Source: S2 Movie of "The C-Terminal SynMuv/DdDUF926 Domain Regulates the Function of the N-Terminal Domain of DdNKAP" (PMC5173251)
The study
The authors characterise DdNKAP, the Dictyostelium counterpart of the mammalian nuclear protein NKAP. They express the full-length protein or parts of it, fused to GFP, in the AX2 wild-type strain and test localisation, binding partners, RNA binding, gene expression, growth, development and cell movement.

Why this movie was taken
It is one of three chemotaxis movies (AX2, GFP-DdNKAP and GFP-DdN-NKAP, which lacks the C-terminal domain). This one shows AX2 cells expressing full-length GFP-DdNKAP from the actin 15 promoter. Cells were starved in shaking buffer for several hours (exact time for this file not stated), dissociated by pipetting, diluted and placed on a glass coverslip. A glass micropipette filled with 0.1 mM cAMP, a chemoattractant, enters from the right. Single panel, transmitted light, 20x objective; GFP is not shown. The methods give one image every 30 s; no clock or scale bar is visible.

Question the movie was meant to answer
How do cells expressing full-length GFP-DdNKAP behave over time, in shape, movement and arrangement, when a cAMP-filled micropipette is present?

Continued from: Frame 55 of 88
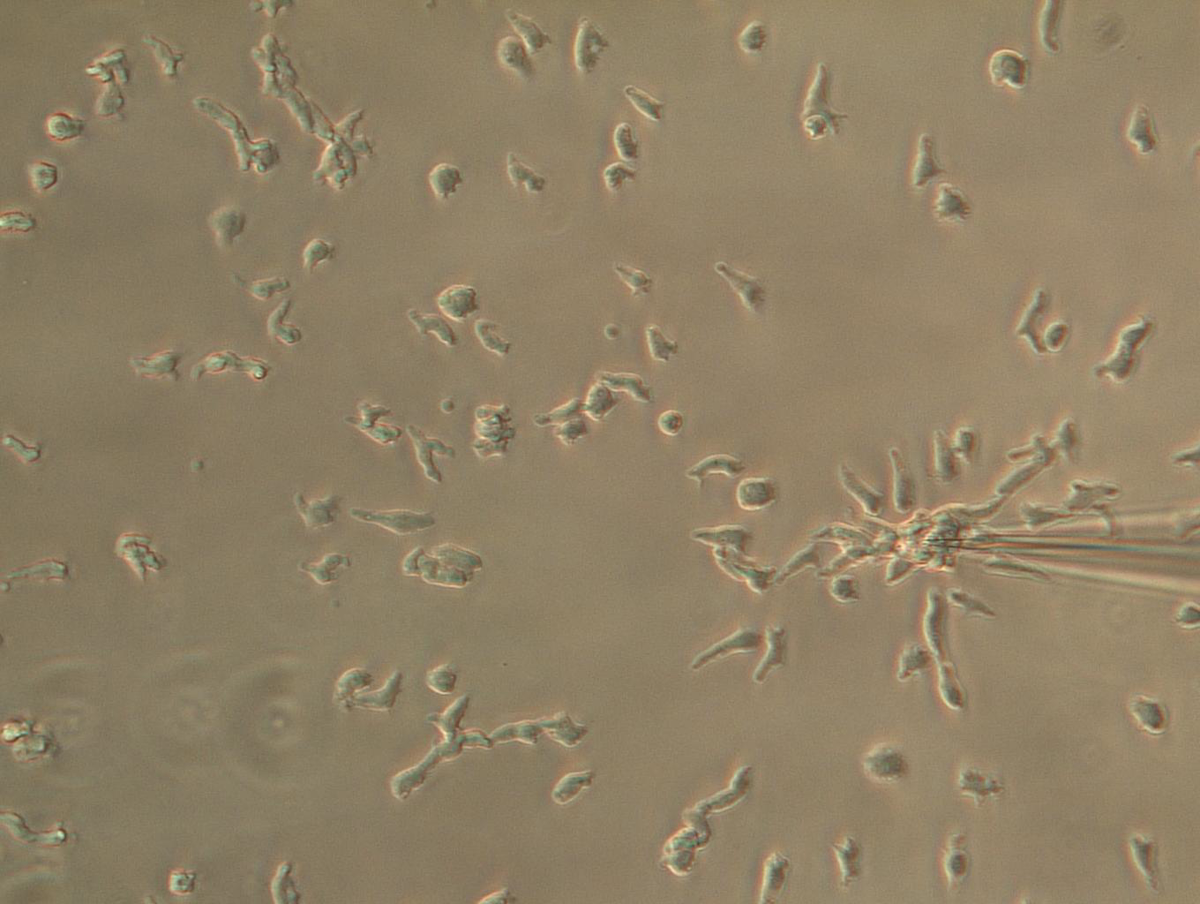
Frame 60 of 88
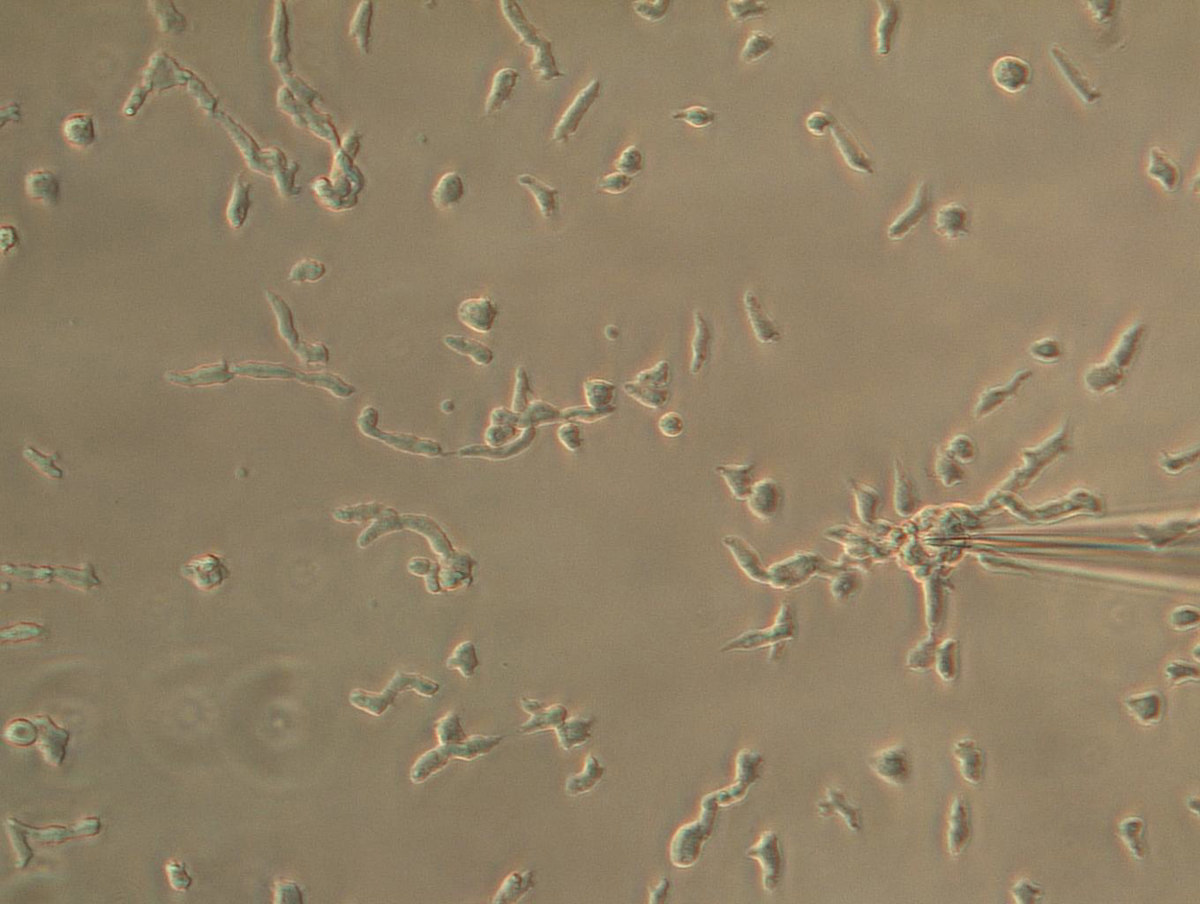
Cells far from the cAMP source elongate and link up almost together, within about 1.5 min, just as their second tipward surge ebbs. The order suggests that a relay pulse first drives cells forward and then leaves them as slender, linked cells that hardly advance: mean tipward movement in the middle and far field falls to a third or less by the end of the interval. The ragged upper-left cells stretch into a file, three mid-left cells join end to end, the bunched mid-field cells uncurl into a chain, and below them the slender neighbours line up behind a compact group and attach to it. Most files point broadly tipward, so the pipette gradient may set direction even if relay sets timing; cAMP itself is unseen.

The links soon strain: leading cells of the upper-left file curl up, one cell slides past the mid-field bunch, and the lower branched chain breaks in two, probably because blocked fronts and unequal speeds outpull adhesion.

Near the source, the cells once folded against the oval cell dock on the stream, which moves inward, cells along the shaft connect into a file, and the pair below shortens into the clump. An elongated cell leaves its round neighbour and crawls tipward, while several round cells still stay put.

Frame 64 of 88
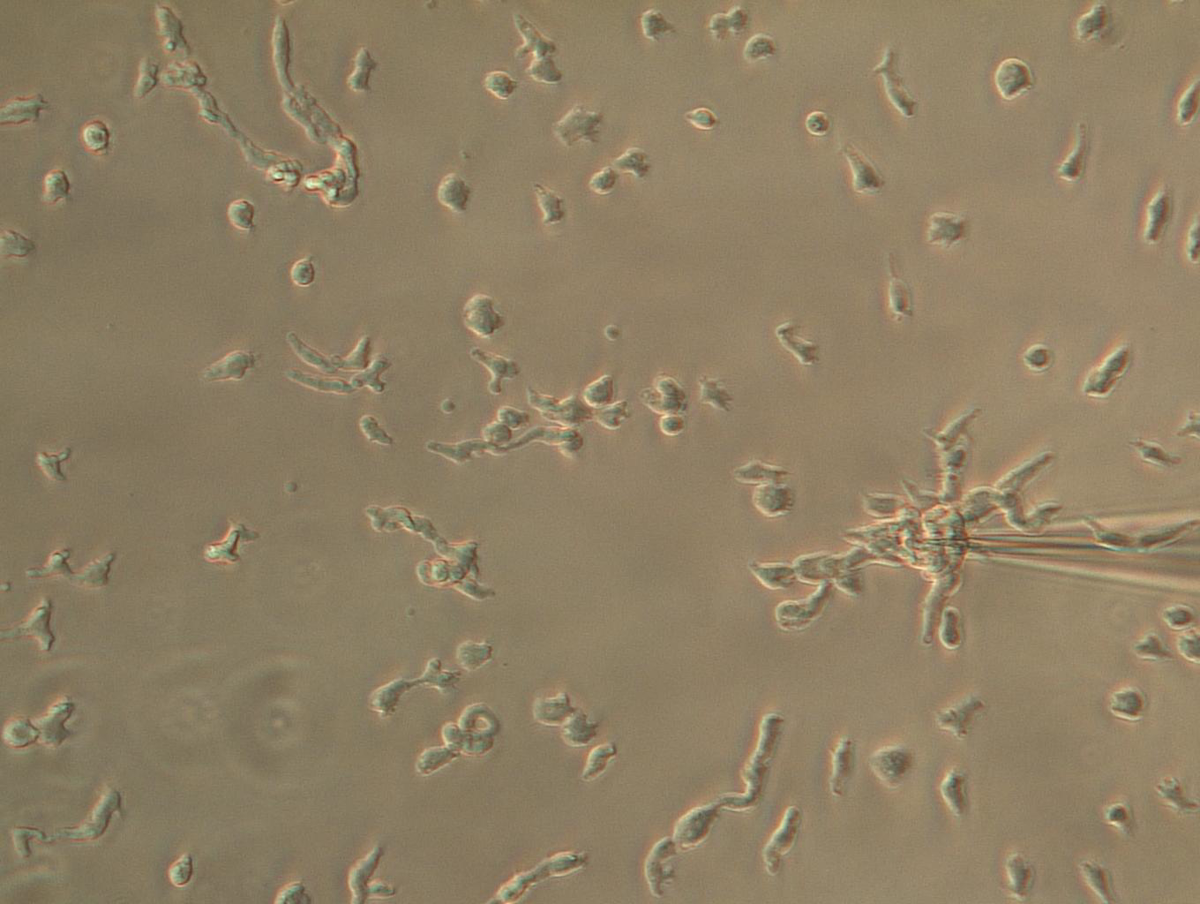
Movement toward the cAMP source picks up again after the lull, first near the source and then farther out, even as many distant cells lose their single smooth front. In the inner and middle field tipward movement rises about fourfold or more in 2 min, reaching a third peak nearly 5 min after the second. The branched shapes therefore probably mark cells reorienting at the start of a new relay pulse, with several fronts competing, rather than simply the decay of the last one. The three-cell file at mid-left splits into separate, partly regrouping cells, the left-edge file breaks into branched cells, and a smooth rod in the upper field becomes ragged. The response is not uniform: both upper-left files persist with their heads bunched together, and the lower file re-extends toward the pipette and gains a follower. Unequal contact or timing could explain this as well as relay.

Near the source, cells keep joining. Two cells link into a new arm above the clump, a forked cell from below turns ragged and then attaches to the stream ahead, and the lower arm draws inward. Another cell leaves its round neighbour and crawls tipward, trailing a thin tail.

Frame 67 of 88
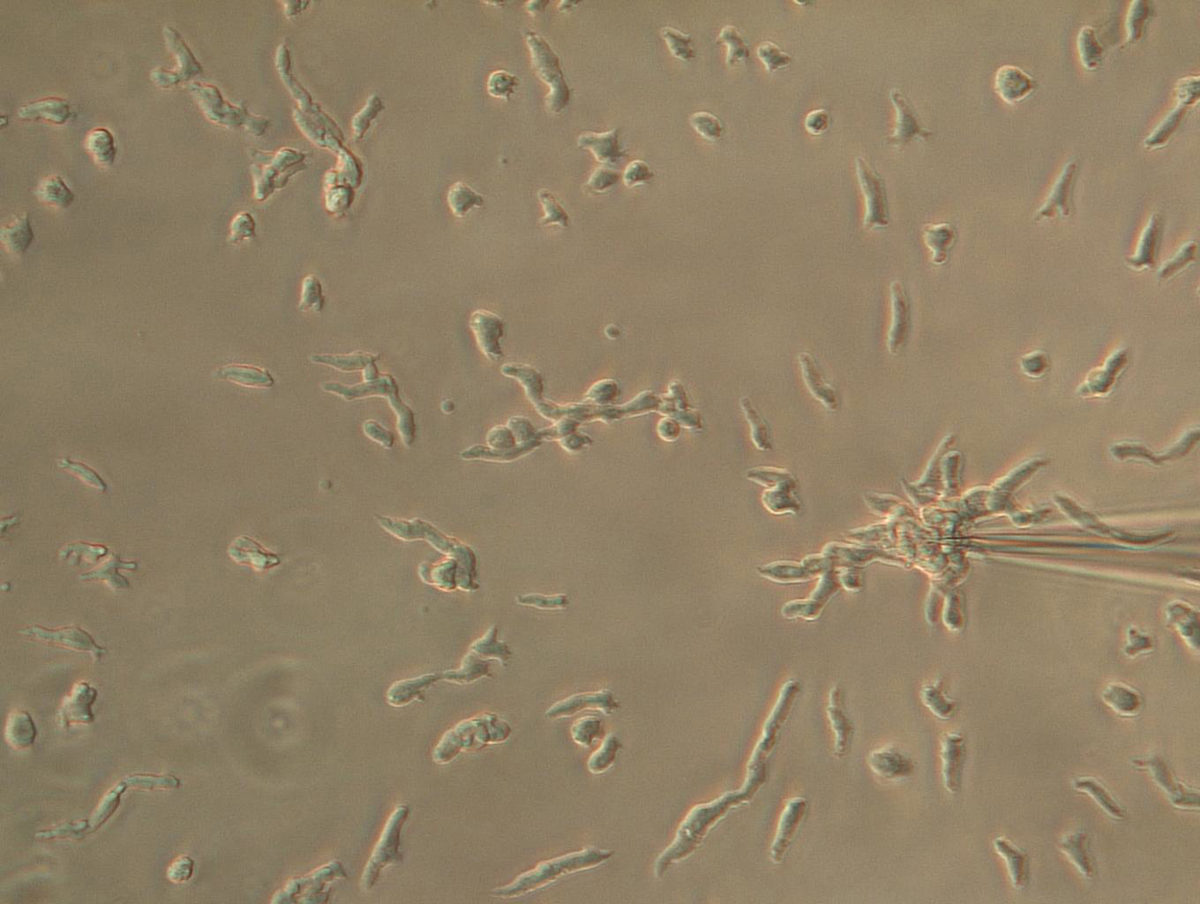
Cells far from the cAMP source regain polarity within about 1 min, again as a tipward surge passes its peak and begins to fade in the middle of the field. Three branched cells near the left edge and mid-left smooth into rods or spindles, and the mid-left group relinks behind an extending leader. Three surges have now come about 4 to 5 min apart at the stated interval, and elongation follows the last two by a minute or so, which strengthens the pulse idea. In other work the wave period shortens from 5-9 min to about 3-4 min as aggregation proceeds [PMC10027319], so this spacing is plausible for relay, although cAMP is unseen here.

A branched cell elongates and joins the mid-field chain as a tail while the chain's front connects with cells ahead, probably by relay plus adhesion. Cohesion remains uneven: the lower branched chain sheds a slender cell that crawls tipward, and one upper-left file loses its bunched head, whereas the lower file straightens into a smooth stream pointing at the source.

Nearer the pipette, a ragged cell and its neighbour above become slender and advance, and a cell along the shaft moves toward the clump. Several round cells still do not respond.

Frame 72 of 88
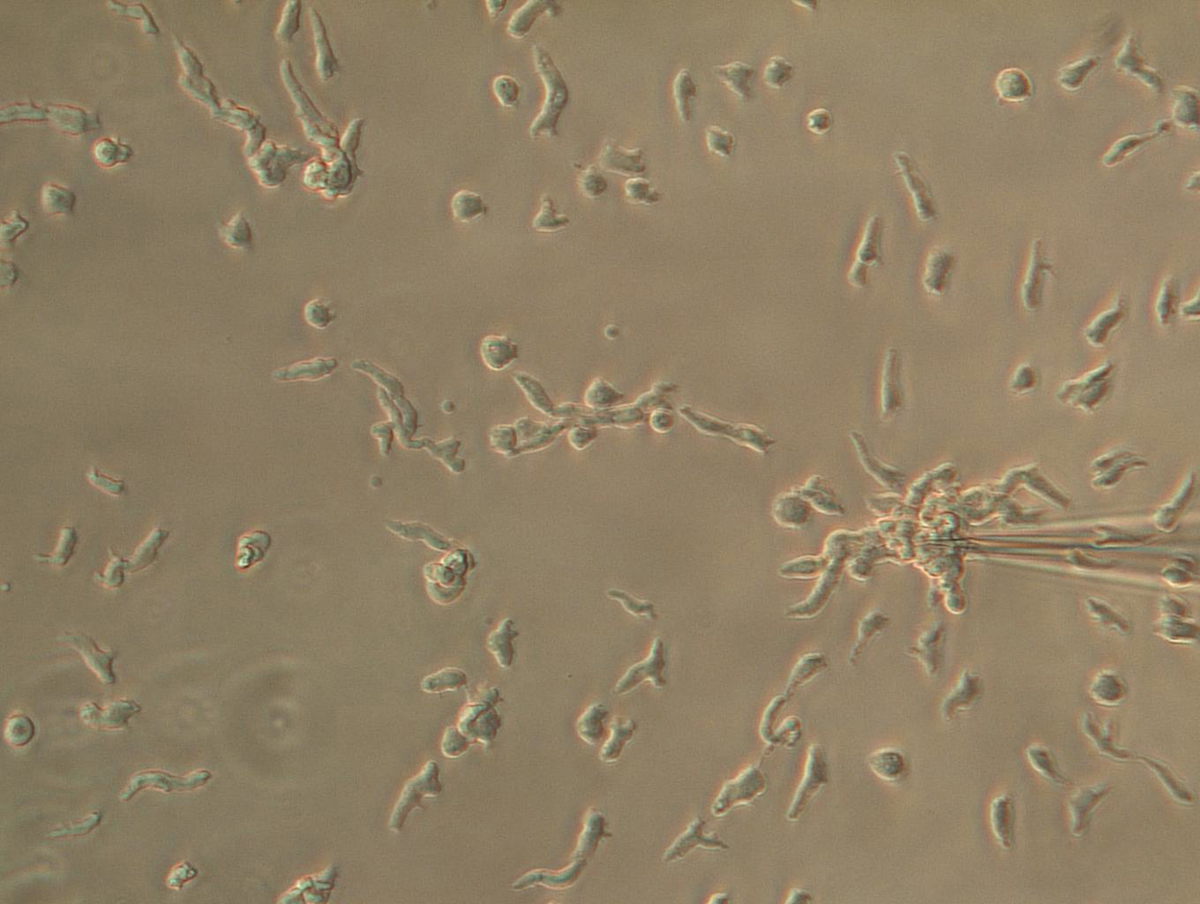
The cAMP source now draws in a nearly radial flow of single cells, as expected when receptors on cells from different sides read the same gradient. Over about 2.5 min, four slender cells above the pipette advance almost in parallel, another reaches the clump's upper edge, and three below close in. An elongated cell beside the shaft hooks onto the upper arm. The clump itself changes little.

Files remain fragile. The lower stream, whose straightness I read as cohesion, kinks, loops and pulls apart, with its leader still stretching tipward; a stalled or turning middle cell probably let followers push against it. The mid-field chain's front stretches forward and separates, while a round cell and its ragged partner ahead nearly reach the stream. The lower branched chain breaks, leaving a cluster. Upper-left file heads bunch together as followers arrive, and the mid-left chain lengthens.

Shapes differ from group to group, but tipward movement does separate by distance: cells nearest the clump speed up, whereas those in the middle and far field slow to about half or less of their last peak. That fits a lull between relay pulses far out and a steady pipette gradient close in.

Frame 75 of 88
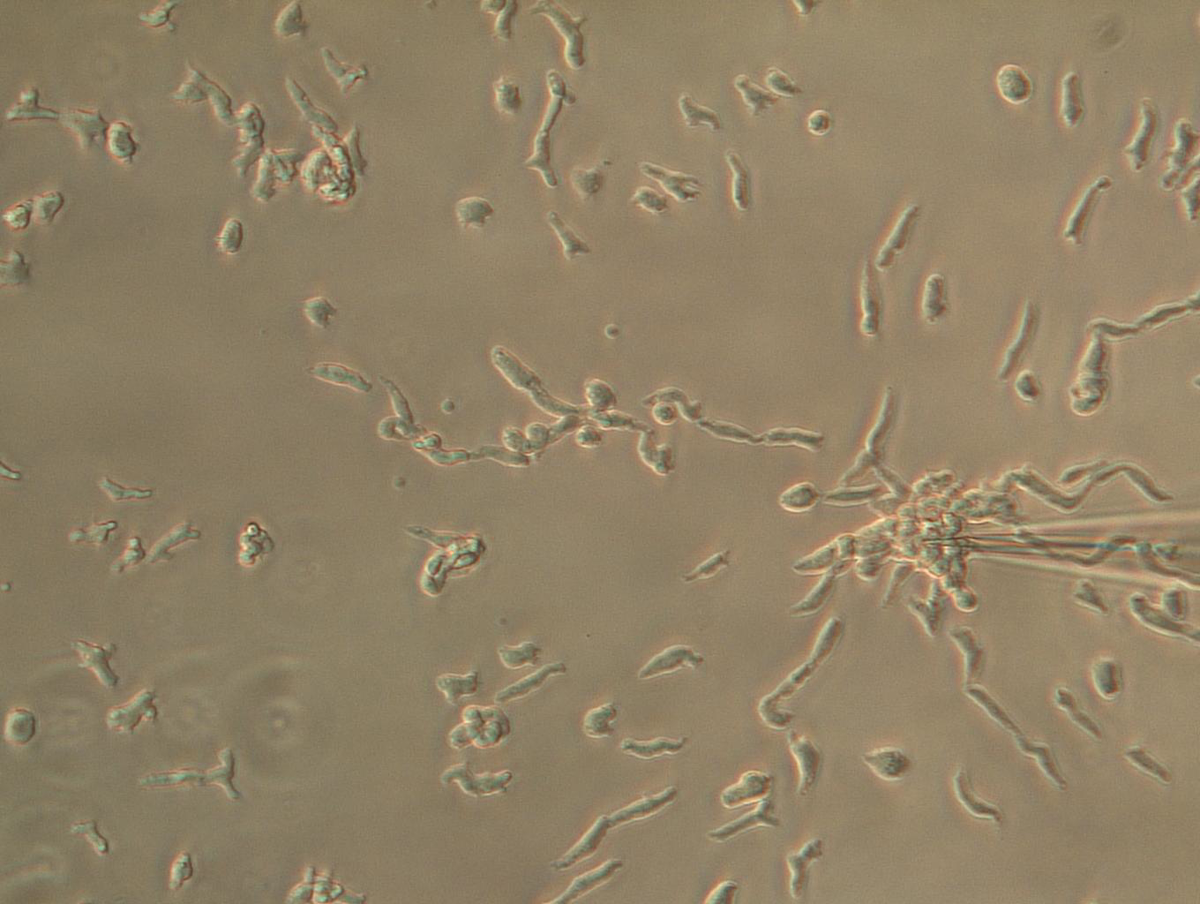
A new round of polarisation spreads through the middle of the field: compact and forked cells below the mid-field chain become rods within about 1 min, mostly aimed tipward. Tipward movement there peaks about 5 min after the previous surge, so the rounds now keep a fairly regular spacing, as relay pulses would. Cells and files toward the far left turn ragged instead, so timing differs by region, perhaps because a wave reaches them later; local contacts could also explain this.

Polarised cells link up at once. The mid-left chain bridges to the mid-field chain, whose detached front gains a follower and stretches toward the source. The lower stream's loop largely uncurls. Single cells below the pipette form a long head-to-tail file, and another file forms above the shaft, showing the nearly radial flow turning into streams.

The ragged partner elongates and attaches to the clump with its round neighbour, the oval cell left by the earlier split, at its tail, probably by adhesion.

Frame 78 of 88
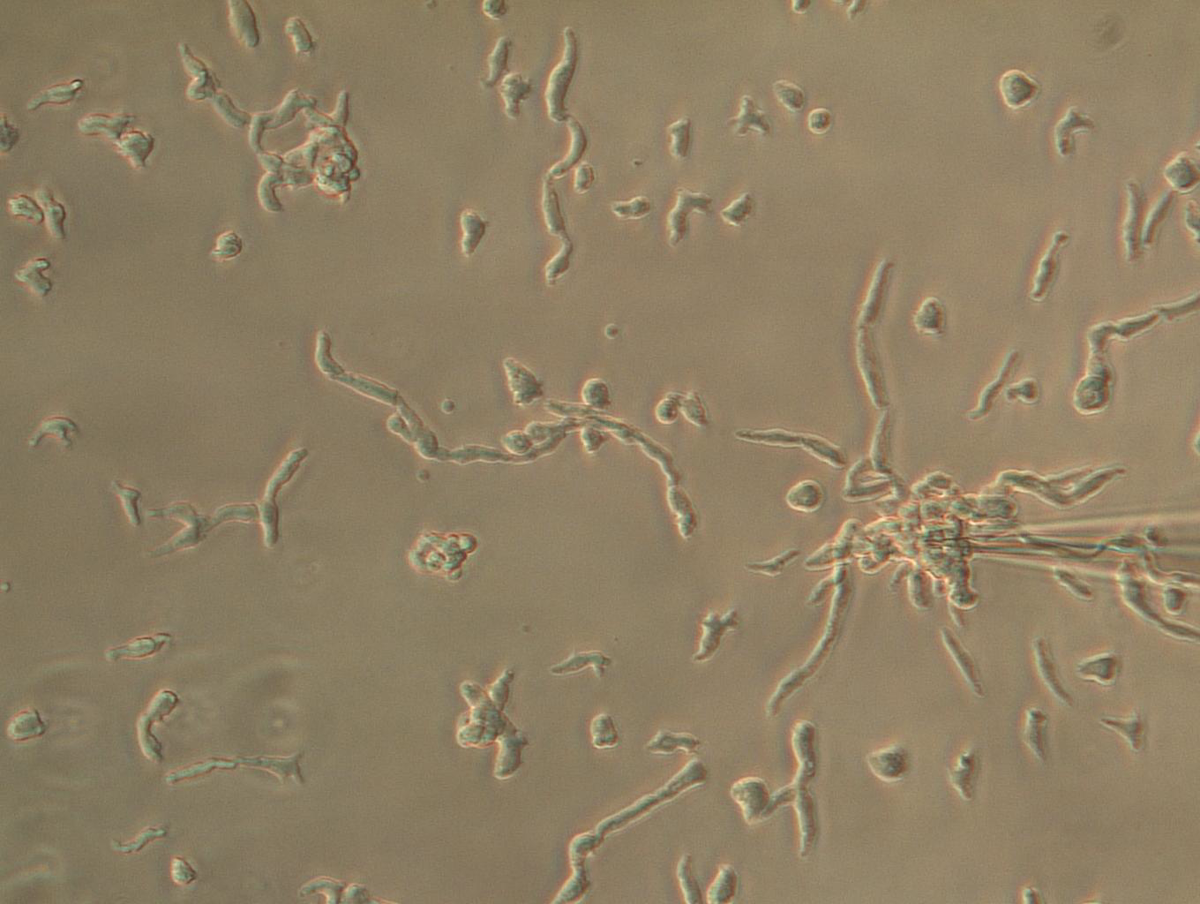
Cells at the far left now polarise about a minute after those in the middle of the field, which supports my suggestion that a relay wave reaches them later. A balled group there opens into rods within about 30 s, and its ragged neighbours stretch and join it as a branched chain. Several middle cells meanwhile branch or shorten, as expected if their receptors adapt after the wave passes. Local contacts could still contribute, and some far-left cells stay ragged.

The mid-left chain recruits from behind: a spindle cell attaches to its tail, then a compact cell elongates and attaches to that one, while its front turns toward the source. In the upper field, separate cells link into a long file.

Near the source, two parallel cells align head to tail and join the upper arm, and the lower file straightens and docks. The long file below the pipette breaks up, however: some cells keep approaching while others turn compact or branched, so strong attraction does not guarantee lasting adhesion.

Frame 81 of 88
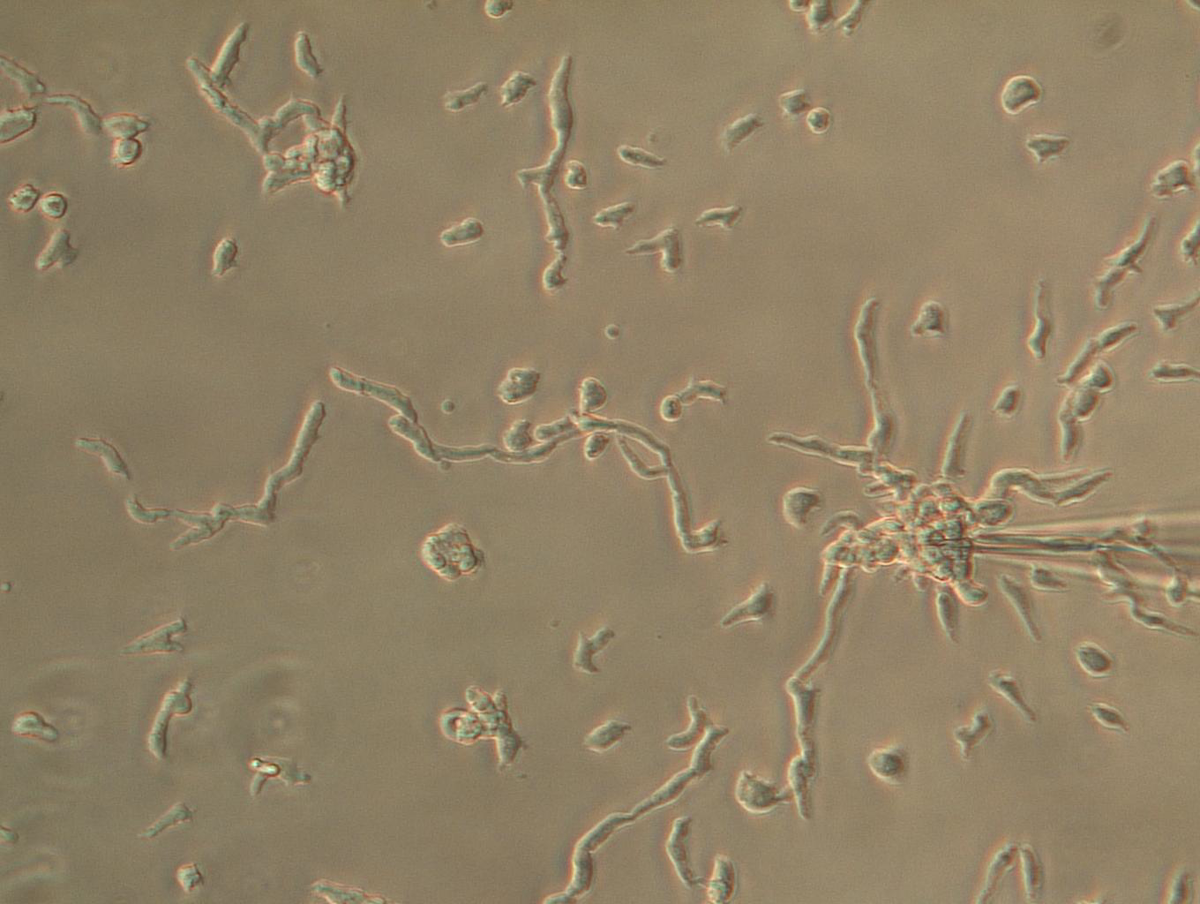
The stream system is growing by recruiting at its tails, as expected if docked cells relay cAMP to those behind. The lower file, docked last time, draws in the short chain below it. That chain's leader crawls up and contacts the file's tail within about 1 min, making a longer stream although an oval cell still sits beside the chain. A slender pair ahead of the pipette docks on the upper arm, and single cells above and below close in directly, probably guided by the pipette gradient alone.

Farther out, a curved cell near the left edge elongates and crawls up behind the mid-left branched chain, which opens into an arc with its leader extending toward the tail of the mid-field chain. The mid-field chain's front first extends, then turns toward the source with a ragged edge, consistent with a new pseudopod being chosen.

Not all contacts hold: the file ending in an oval cell above the shaft breaks into separate cells, and a lower-left slender pair retracts into a compact, forked shape. Two mid-field clusters stay balled up.

